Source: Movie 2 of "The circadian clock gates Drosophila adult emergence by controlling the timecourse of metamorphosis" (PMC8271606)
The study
The authors image individual Drosophila melanogaster through the last days of metamorphosis, in animals with normal or altered clocks, to ask how the circadian clock affects the time of adult emergence.

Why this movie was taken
It is one of a pair following the heads of wild-type animals of the same chronological age. The developing adult lies inside a translucent pupal cuticle, with molting fluid between the two; the operculum was removed to expose the head. There is no fluorescent marker: the image is reflected light under oblique 840-nm illumination, which the fly clock does not detect, and bright patches are reflections from the head surface. Animals were entrained to 12 h light:12 h dark, then filmed in constant darkness at about 20 °C on a rotating disk, one image every 12 min. Single panel; printed clock in hh:mm. Any arrowheads are the authors' marks. No scale is given.

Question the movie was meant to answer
Does the appearance of the head surface change during the final 1-2 days of metamorphosis, and if so where and when?

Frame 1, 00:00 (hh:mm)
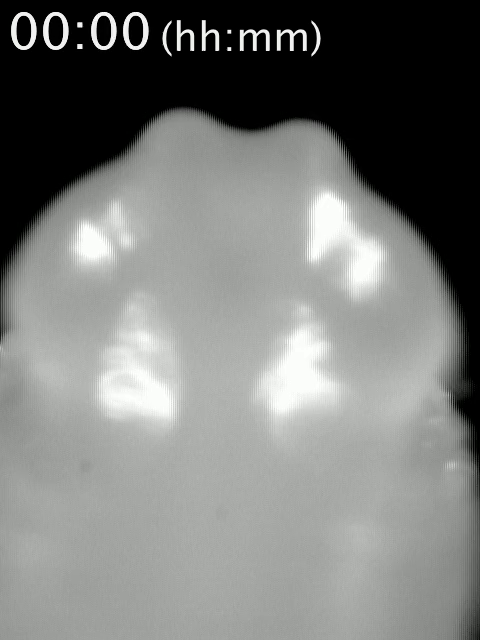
The animal is a pharate adult, a nearly finished fly still enclosed in its pupal cuticle. Earlier in metamorphosis its epidermis detached from that cuticle and secreted the adult one beneath it, leaving molting fluid between the two. From other work, falling ecdysteroid levels permit the last steps of maturation, and a peptide cascade including ecdysis-triggering hormone and eclosion hormone then drives emergence. Clocks in the brain and the prothoracic gland restrict emergence to a daily window. What is less clear is whether they act only on the final trigger or also on the maturation that precedes it. The head surface could offer a visible readout of that maturation, and the 840-nm light lets it be followed without resetting the clock.

At this point the head still appears sealed and wet. The contour is smooth and continuous over the two anterior bulges, probably the antennal region, and over the rounded flanks where the eyes lie. No bristles or eye facets can be resolved, as expected if fluid and pupal cuticle still cover the adult surface, although soft focus could also hide them. The paired reflections, broad and smooth-edged in front, fit a continuous wet interface. Nothing indicates emergence has begun, and one frame cannot show how close it is.

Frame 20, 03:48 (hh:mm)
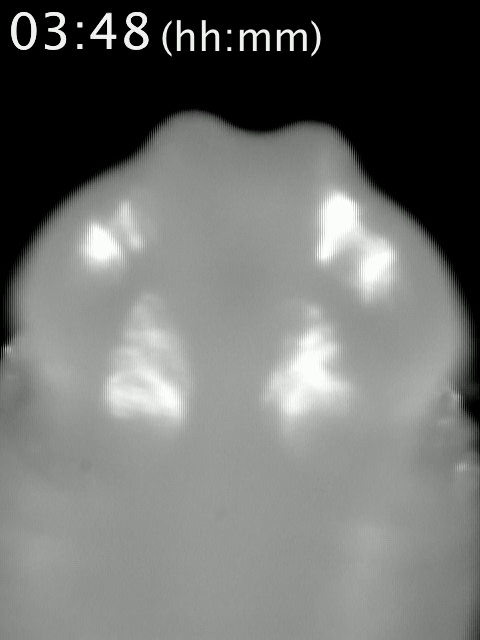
The pharate adult stays in its sealed, fluid-filled state: over almost four hours the head surface keeps the same organisation, with the anterior bulges, eye flanks and all four paired reflections holding their shapes and relative positions. The head as a whole sits slightly to one side at times, but it moves as a unit and returns, which fits repositioning on the rotating disk rather than muscle activity or ptilinum inflation.

The one trend is a gradual dimming, by about a tenth in the thorax and mid-head and rather less over the eye flanks, with the rear reflections also losing intensity. Lamp drift is unlikely to be the main cause: in the paired animal the same tissues dim while a fragment lying outside the fly keeps its brightness. So the tissue probably returns less light as it matures, for example through pigment or changing internal scattering, though the movie does not say which.

This is not a surface change. Any loss of molting fluid has not visibly altered the head yet, and internal maturation, such as the decline in ecdysteroids known from other work, cannot be read from this view.

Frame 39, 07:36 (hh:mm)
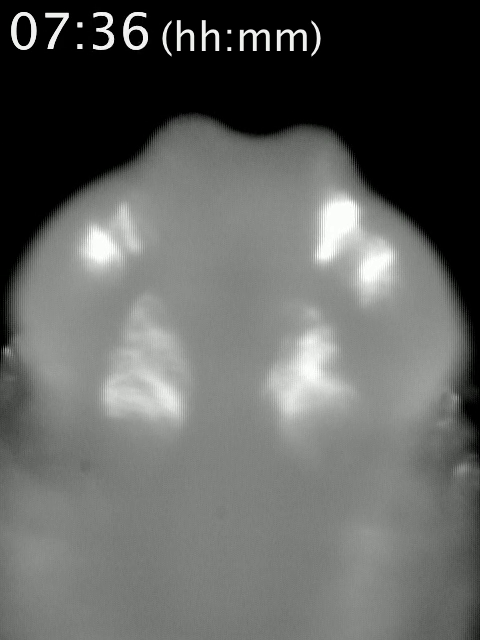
The pharate adult is still sealed in fluid and pupal cuticle nearly eight hours in, with no sign that its head surface has begun to change. The antennal bulges and eye flanks keep their contour, the reflections keep their outlines, and no bristles or facets have emerged, so the fluid layer is probably still continuous over the head.

The dimming noted earlier continues and is clearly uneven. Since the start the thorax and mid-head have lost about a quarter of their brightness and the region just behind the eyes nearly a third, but the eye flanks only about an eighth. One lamp drifting would not fade neighbouring tissues so differently, so maturing cuticle or deeper tissue that absorbs more or scatters less light is the likelier explanation; the cell types involved remain unknown.

A gradual fade without any change in surface texture is not evidence of fluid resorption. If resorption makes a visible step, it has yet to come; the animal's hormonal state remains hidden in this view.

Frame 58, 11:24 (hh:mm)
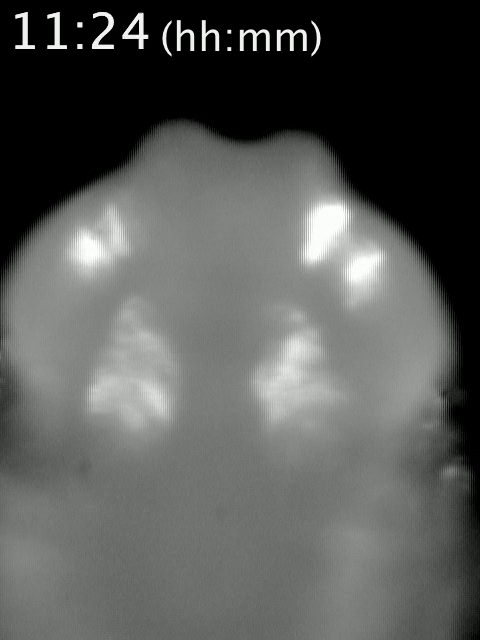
The pharate adult is still enclosed and wet, but its rear head surface may be showing a first subtle, local change. The rear pair of reflections loses intensity and also changes pattern: on one side the bright band along the base breaks into two softer lobes, and on the other the bright core fades into a more even, mottled patch. This builds gradually and is clearest from about 10:12. The front reflections and head contour barely change, although saturation could mask a modest loss in front.

A uniform drop in illumination would not redistribute brightness within a patch, so something probably shifted locally. Thinning of the molting fluid, slight movement of the pupal cuticle against the adult head, or a change in the underlying tissue could each do this, as could a small tilt of the animal.

No bristles or facets have appeared and the ptilinum shows no sign of inflation, so this is not yet convincing fluid resorption and emergence has not begun.

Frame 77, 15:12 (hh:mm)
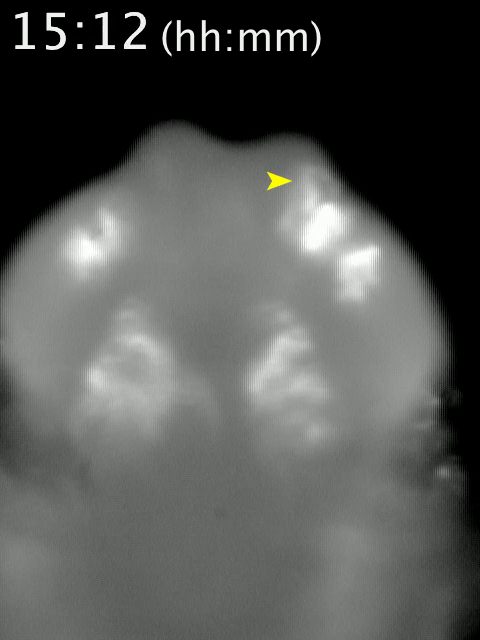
The pharate adult's head surface now begins a distinct local change, probably the first visible step of molting-fluid withdrawal. Between 14:00 and 14:36, a faint, streaky reflection appears ahead of the front reflection on one side, toward the antennal bulge. By 15:12 it is brighter and broader, and the neighbouring smooth, saturated patch has shrunk. The authors' arrowhead marks this spot.

As the epidermis reabsorbs fluid, the pupal cuticle would probably settle onto the uneven adult cuticle and wrinkle, scattering light from many small facets instead of one smooth interface. Air entering the gap could look similar. Whole-head tilt is less likely, because the contour holds and the opposite front reflection changes little.

The rear reflections reorganised more slowly throughout, becoming more broken and spreading backward, which strengthens the earlier suspicion of a real surface change there. Most of the head remains smooth, and nothing shows ptilinum inflation or emergence.

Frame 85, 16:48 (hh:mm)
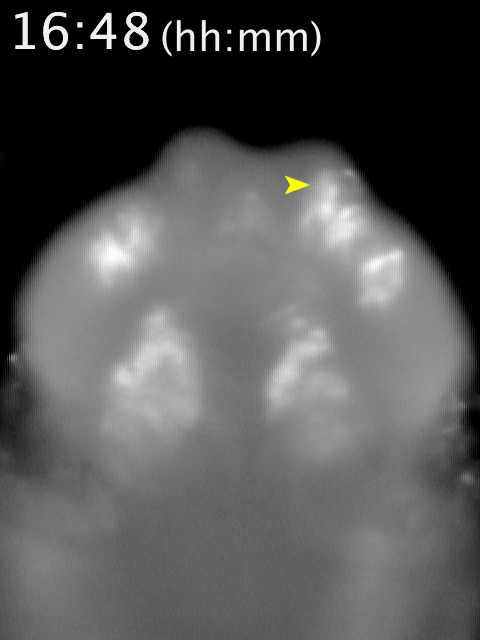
The surface change is now spreading beyond its starting point, as expected if molting fluid is thinning across the front of the head. Beside the arrowhead, the smooth, saturated patch breaks up, mostly between 15:24 and 16:12. By 16:48 it is a cluster of small bright lobes continuous with the streaks ahead of it. A faint mottled patch also develops near the midline behind the antennal bulges, barely detectable at first and clear by 16:36, with a weaker one at the base of the opposite bulge.

New reflections at separate sites, with the head contour nearly unchanged, make simple tilt or lamp drift a poor explanation. Probably the epidermis is taking up fluid and the pupal cuticle is settling unevenly onto the adult cuticle; air entry remains possible. The rear reflections also keep reorganising, one filling in from a ring to a wedge.

The eye flanks remain smooth, so the change is patchy and incomplete. Nothing shows ptilinum inflation, and emergence has not begun.

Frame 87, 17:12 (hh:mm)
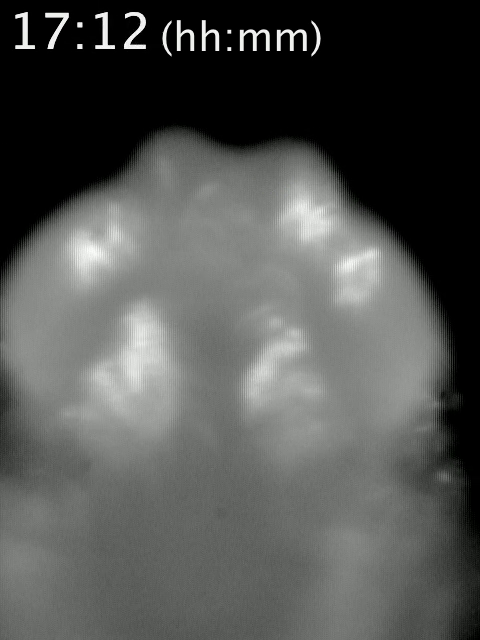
The molting-fluid layer is still rearranging over the head, but the altered zone is not simply advancing. On the side the authors marked, the foremost streaks and a small glint at the edge of the antennal bulge have faded by 17:00, and by 17:12 the reflection has drawn back into a compact cluster of lobes. The neighbouring patch nearer the eye keeps its shape, so this is a local change; the sideways shift of the whole head is probably repositioning on the disk.

The midline mottling gives way to a faint oblique streak. One rear patch gains a bright lengthwise ridge and short streaks reaching outward and backward, while its partner stays nearly constant. Probably the pupal cuticle is forming and losing folds as fluid thins or shifts beneath it, so a fading glint need not mean fluid has returned. My earlier "spreading" therefore overstated a steady forward progression.

The eye flanks remain smooth and the contour holds, with no ptilinum inflation or emergence.

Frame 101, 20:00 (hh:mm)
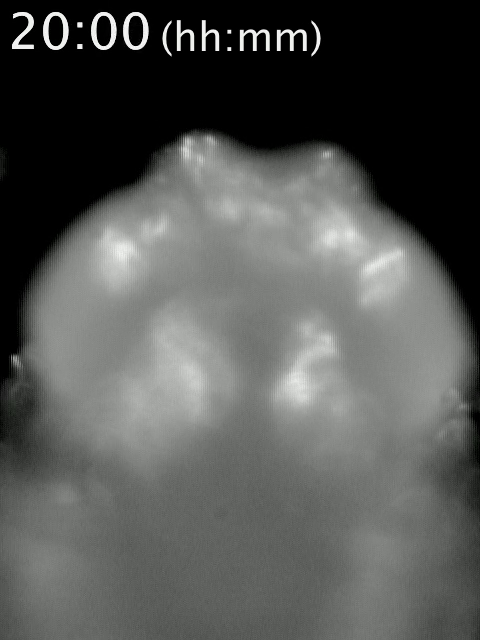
The molting-fluid layer now changes over both antennal bulges, so a one-sided disturbance has become a change across the front of the head. A faint streak appears on the bulge opposite the authors' mark by 17:48 and is a bright lengthwise patch by 18:00. By 18:36 both bulges carry clusters of fine glints, and by 20:00 these have shrunk to points at the tips while softer mottling bridges the midline behind them. Single glints come and go, but the affected area has clearly grown.

This growth is interrupted once. At 18:24 the bulges turn smooth, the front reflections on the marked side fuse into intense patches and both rear patches change form; by 18:36 the rear patches and ridge have largely returned. Fluid could not plausibly be lost and regained so fast, so a brief movement or pressure pulse, or a tilt, is more likely.

Otherwise, fluid is probably being withdrawn and the pupal cuticle is settling onto the uneven antennal surface, folding as it does; air entry could also scatter light this way.

At the rear, one patch becomes diffuse while its partner grows more compact, so the two sides are not synchronised. The eye flanks remain smooth, and neither ptilinum inflation nor emergence is visible.

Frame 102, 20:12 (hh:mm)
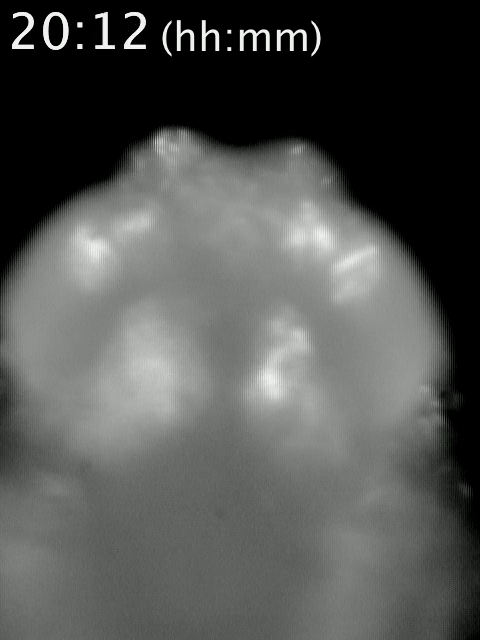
The molting-fluid layer continues its small local rearrangements, but 12 minutes brings no new stage. The whole head has moved sideways by roughly a third of the width of an antennal bulge with its contour intact, most likely from repositioning on the disk, so I count only changes relative to neighbouring structures.

The mottling that bridged the midline behind the bulges has largely faded to faint streaks, and on one side two small lobes in front of the eye have merged into a short bar. The diffuse rear patch softens further. The opposite rear patch and the ridged patch near the eye keep their form, which argues against a general loss of focus or light.

The pupal cuticle is probably still folding and relaxing over a thinning film, though the move could have altered some glints by changing their angle. The bulge-tip glints persist but are dimmer, so they support lasting contact only weakly. The eye flanks remain smooth, and neither ptilinum inflation nor emergence is visible.

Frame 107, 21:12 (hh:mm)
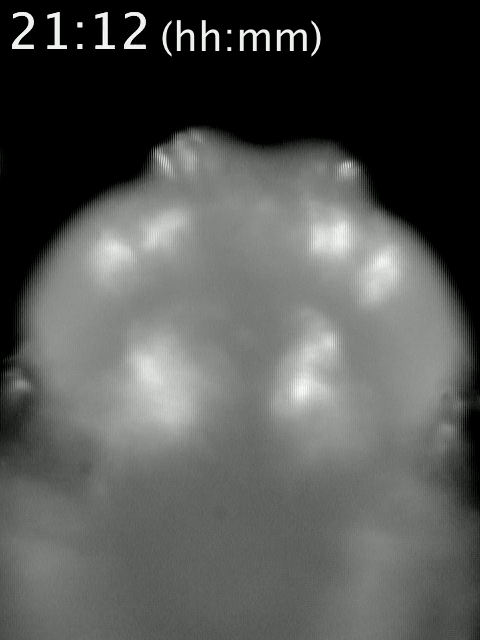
The molting-fluid layer keeps rearranging, and the altered area does not expand. Up to 20:48 the changes are gradual: the midline mottling stays faint, the glints on both antennal bulges shift toward their outer sides, and the diffuse rear patch gathers into a brighter core.

At 21:00 the glints vanish from both bulges together, the front reflections become broad and intense, and the rear pair changes pattern. The front outline also advances by about 1% of head width. By 21:12 the outline is back and much of the pattern has returned. So rapid a return does not fit resorption and refilling. It resembles the 18:24 episode, and the small advance favours a brief forward push or pressure pulse that stretched the covering cuticle, although a nod of the head could look the same. I would not count it as a stage.

Afterward the straight ridge near the eye is replaced by a softer oblique patch, suggesting that a fold relaxed or moved. The loss and relocation of the tip glints weaken my earlier idea that they were lasting contact points. The eye flanks remain smooth, and neither ptilinum inflation nor emergence is visible.

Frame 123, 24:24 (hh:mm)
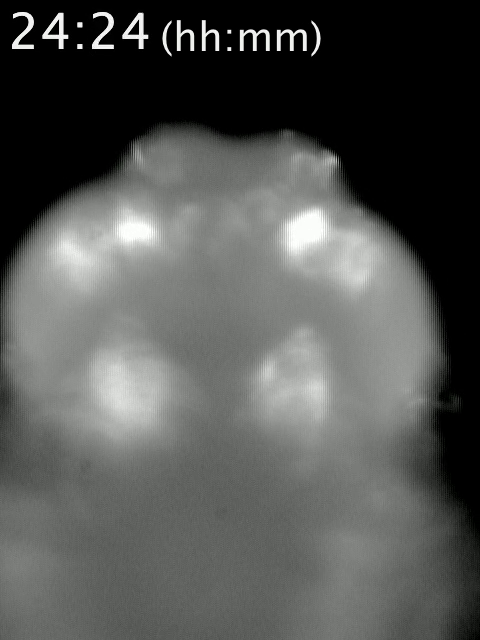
The molting-fluid layer remains unsettled, but the front of the head is moving toward a different, more stable pattern. The inner front reflections, beside the antennal bases, grow compact and intense on both sides by 22:12. One loosens again at 22:48, but both are strong from 23:24. Meanwhile the outer patch on one side breaks into a soft, netlike mottle that persists from about 22:24.

A compact reflection implies a locally smooth interface, so pupal cuticle has probably been drawn taut there, or fluid has pooled, while beside it the cuticle is wrinkled over a thinner film. Redistribution thus seems likelier than uniform drying. This brightening builds over an hour and lasts, unlike the episodes at 18:24 and 21:00 that reversed within one image, so it is probably a different event.

Glints on the bulges and mottling behind them come and go. At the rear, one patch becomes rounder and its partner broadens into a mottled wedge. The eye flanks remain smooth, and neither ptilinum inflation nor emergence is visible.

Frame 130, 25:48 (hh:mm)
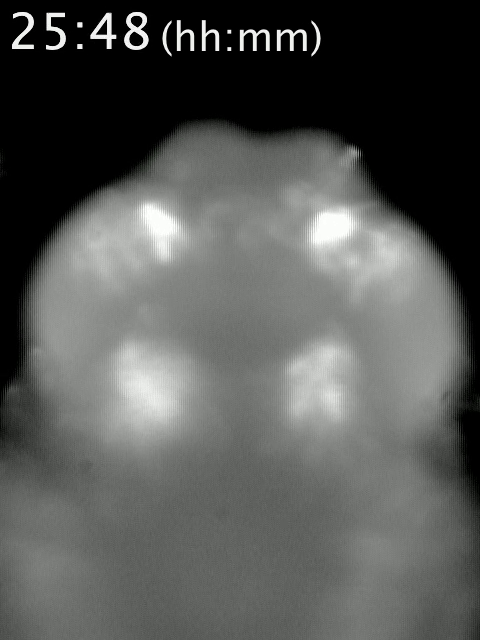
The wrinkled state beside the eyes is becoming two-sided, which suggests that the molting-fluid film is now thinning on both flanks of the front of the head. The outer front patch that had stayed relatively coherent loses its bright core gradually from 24:48. By 25:36 it has spread into a faint mottle crossed by oblique streaks, and these soften by 25:48. Its partner, already netlike, stays so. Probably the pupal cuticle is forming shallow folds over the adult cuticle as fluid leaves or shifts, though air entry could also scatter light this way.

The inner front reflections remain intense, supporting a lasting smooth or taut zone beside the antennal bases. One stretches backward into a tail from 25:12, so the border of that zone is still moving. At the rear, the mottled wedge breaks into a blockier cluster while its partner keeps a diffuse bright core.

One antennal bulge loses its edge glint by 24:48; the other keeps its own. The outermost eye flanks remain smooth, and neither ptilinum inflation nor emergence is visible.

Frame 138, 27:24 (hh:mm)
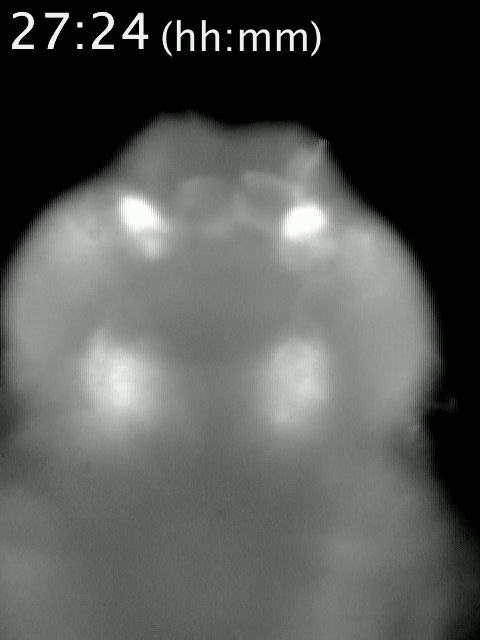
The film over the eye flanks is moving from a wrinkled state to a smoother, more even one, probably as the pupal cuticle settles onto the adult surface. The netlike mottle on the side where it had lasted longest breaks into oblique streaks by 26:00. By 26:24 it is mostly a faint haze, and it stays that way; the streaks on the opposite flank soften too. The wrinkling I called two-sided was therefore a passing phase. Fluid flowing back could also smooth the surface, and the reflections alone cannot exclude that.

The rear cluster on the same side fuses into an even, finely mottled oval by 26:24, while the inner front reflections stay compact. Between the antennal bases, curved outlines appear from 26:00 and remain in changing form. They may be adult relief showing through a thinner film, or pupal-cuticle folds. The bulges look slightly more angular, and a streak crosses one at 27:24. Neither facets, ptilinum inflation nor emergence is visible.

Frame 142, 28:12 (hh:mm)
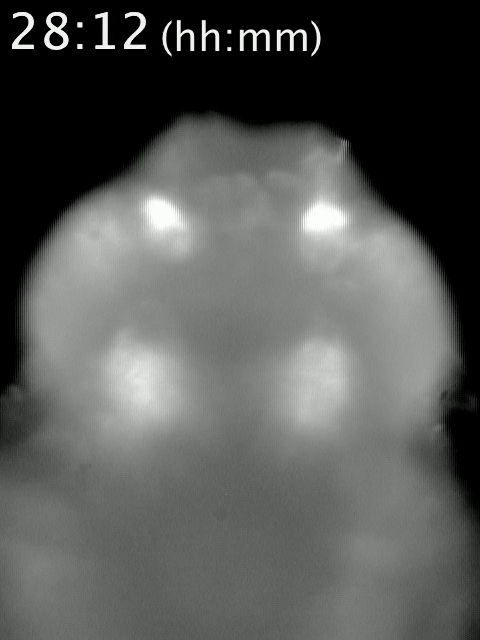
The film over the eye flanks and the back of the head has become relatively stable, while the interface between the antennal bases is still being remodelled. The flanks keep their faint haze and the rear ovals hold their form, so the smoother state has now lasted nearly two hours. That fits pupal cuticle settled over a thin film, although a smooth layer of remaining fluid would look much the same.

Between the antennal bases, the long curved outline on one side shortens by 27:36, and by 28:12 the outlines are a row of faint, rounded arcs. The oblique streak on the neighbouring bulge also softens early into a hazy band running back to the inner front reflection. Fixed adult relief should not change shape this way, so pupal-cuticle folds or moving fluid now seem likelier than the relief I suggested earlier.

The head moves sideways as a unit at 28:12, probably through repositioning. No facets, ptilinum inflation or emergence are visible.

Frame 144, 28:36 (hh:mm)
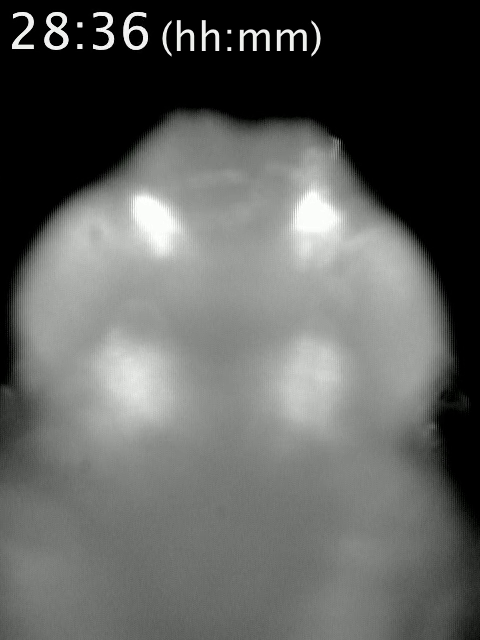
The animal's head and thorax change together, probably the start of the emergence programme, while the back of the head keeps its pattern. Almost nothing changes by 28:24. By 28:36 the row of rounded arcs has been replaced by thin, transverse streaks, and both inner front reflections have enlarged, one stretching backward into an oblique bar. A faint line also becomes clearer between the other reflection and the neighbouring eye flank, and the front outline advances by about 1% of head width. Probably the pupal cuticle has been pulled into a new set of folds, with a larger smooth or taut zone beside the antennal bases; this further weakens the idea that the arcs were fixed adult relief.

The head and thorax brighten by more than a tenth in the same step. Lighting is a poor explanation: the paired animal brightens by about a fifth as its head expands before emergence, while a fragment outside it gains much less. Air sacs filling with gas could make tissue scatter more light, but that is a guess. Whether the pattern lasts will help separate this from the reversible episodes at 18:24 and 21:00. No facets, ptilinum inflation or emergence are visible.

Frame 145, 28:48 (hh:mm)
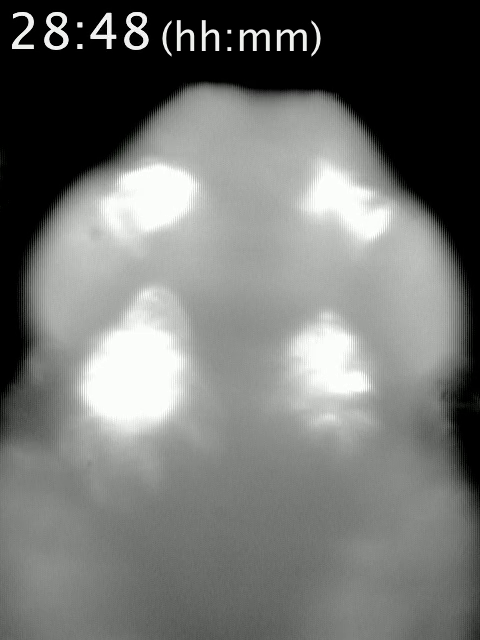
The pharate adult now swells the front of its head forward, probably as the emergence motor programme extends the ptilinum. The front edge advances by 6-7% of head width, about a quarter of the distance between antennal bulges and front reflections. The rear reflections shift much less and fragments at the case edge stay roughly in place, so this is mainly an expansion of the front, although some forward push of the whole head cannot be excluded. The earlier sideways shifts lacked such an advance.

At the same time the transverse folds between the antennal bases disappear and the cleft between the bulges almost flattens. Both reflection pairs enlarge and turn intense, the rear ones saturating on one side and breaking into bands on the other. Internal pressure probably stretches the covering cuticle. In other work rhythmic contraction of thoracic muscles expands the ptilinum, which opens the operculum [PMC7225733]; no discrete sac is visible here, so its extension remains an inference.

The 28:36 rearrangement was probably an early part of this. Similar smoothing at 18:24 and 21:00 reversed within 12 minutes, with at most a slight advance, so persistence is the key test. The fly has not emerged.

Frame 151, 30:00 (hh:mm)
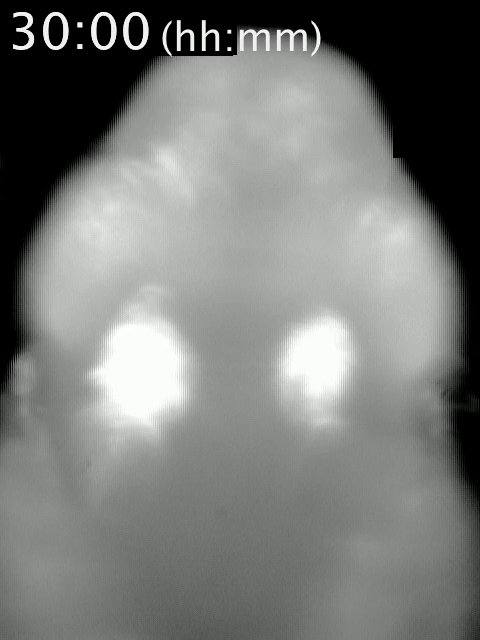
The pharate adult is expanding the front of its head further, most likely extending its ptilinum as the emergence motor programme proceeds. The blunt, smooth state of 28:48 advances a little more by 29:00 and then holds through 29:24, so it passes the persistence test that the episodes at 18:24 and 21:00 failed. At 29:36 the front becomes narrower and more domed, holds at 29:48, then by 30:00 swells well forward as one broad bulge without the cleft; its leading edge runs into the printed clock, so its full extent is not measurable.

The rear reflections and neck stay nearly in place, so the front is expanding rather than the whole head advancing. In other work, rhythmic contractions of thoracic muscles expand the ptilinum to open the operculum [PMC7225733]; 12-min sampling cannot show the contractions themselves.

Both front reflections vanish by 30:00, leaving faint mottling and streaks. Probably the new curvature redirects light and the pupal cuticle has been stretched or displaced; no tear is resolved. The thorax has not moved forward, so the fly has not emerged.

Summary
Before emerging, a pharate adult fly must withdraw the molting fluid between its new cuticle and the pupal cuticle, then break out by inflating its head. From other work, falling ecdysteroids permit this maturation, and a peptide cascade drives emergence; neither is visible here. For the first ten hours the head stayed sealed, smooth and wet. Tissue dimmed unevenly, the thorax losing about 40% of its brightness by about 16:00 and the eye flanks about 15%; the paired animal dimmed under a steady lamp. The rear surface changed subtly from about 10:12. A distinct change began beside one antennal bulge at 14:00-14:36 and involved both bulges by 18:00-18:36. Streaks, glints and mottling then formed and faded, wrinkling both front eye flanks by 25:36 and smoothing into haze by about 26:24-27:24. Brief smoothing at 18:24 and 21:00 reversed within one image. Probably fluid was withdrawn while the pupal cuticle folded and settled onto the adult surface, although air entry remains possible. Head and thorax brightened at 28:36, the front of the head swelled at 28:48 and became a dome by 30:00, most likely the ptilinum extending. The fly was still enclosed in the last frame.

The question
Yes: the head surface changes, and the movie shows where and when in this animal, but explains it only partly. The smooth reflections at 00:00 give way to streaks beside one antennal bulge from about 14:24, where the authors' arrowhead first points. Both bulges carry glints by 18:36, and by 27:24 the eye flanks are hazy and the inner front reflections compact. The clear change thus starts about 16 hours before the last frame, matching the authors' legend, which puts emergence at around 30 hours. Their paired animal follows the same order from about 6 hours and emerges about 7 hours earlier. In other work pharate adults are staged as S, S/G and G (which I take as smooth to grainy) at about 9, 6 and 3 hours before emergence [PMC9808536]; cooler conditions or an earlier scoring point could explain the longer interval here. The earlier rear change is less certain. Loss of molting fluid is an inference, because reflections do not measure fluid. Two wild-type animals cannot show clock control, and emergence itself is not recorded.

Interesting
1. The front change began on one side about 3.5 hours before the opposite bulge. The paired animal's first marked change lies on the same side of the view, so oblique lighting may simply reveal that side sooner; locally controlled fluid withdrawal or chance contact are alternatives. I am confident of the asymmetry in this view, but not its cause. Filming animals with the light reversed, with optical coherence tomography to measure fluid thickness, would test this.

2. At 18:24 and 21:00 the bulge glints vanished and the front reflections smoothed, largely reversing within 12 minutes; at 21:00 the front outline also advanced by about 1% of head width and returned. Similar smoothing persisted from 28:48 with a much larger advance. The early episodes could be brief movements or pressure pulses before the emergence programme, but a nod or tilt is possible. Imaging every second, with muscle calcium recording, would separate these.

3. Head expansion looked stepwise: brightening at 28:36, a blunt front from 28:48 that changed little from 29:00 to 29:24, a dome at 29:36 and a large swelling by 30:00. Separate motor phases could build pressure and then extend the ptilinum. I am fairly confident of the steps, less of the mechanism. Faster imaging while silencing the relevant peptide-responsive neurons would test it.

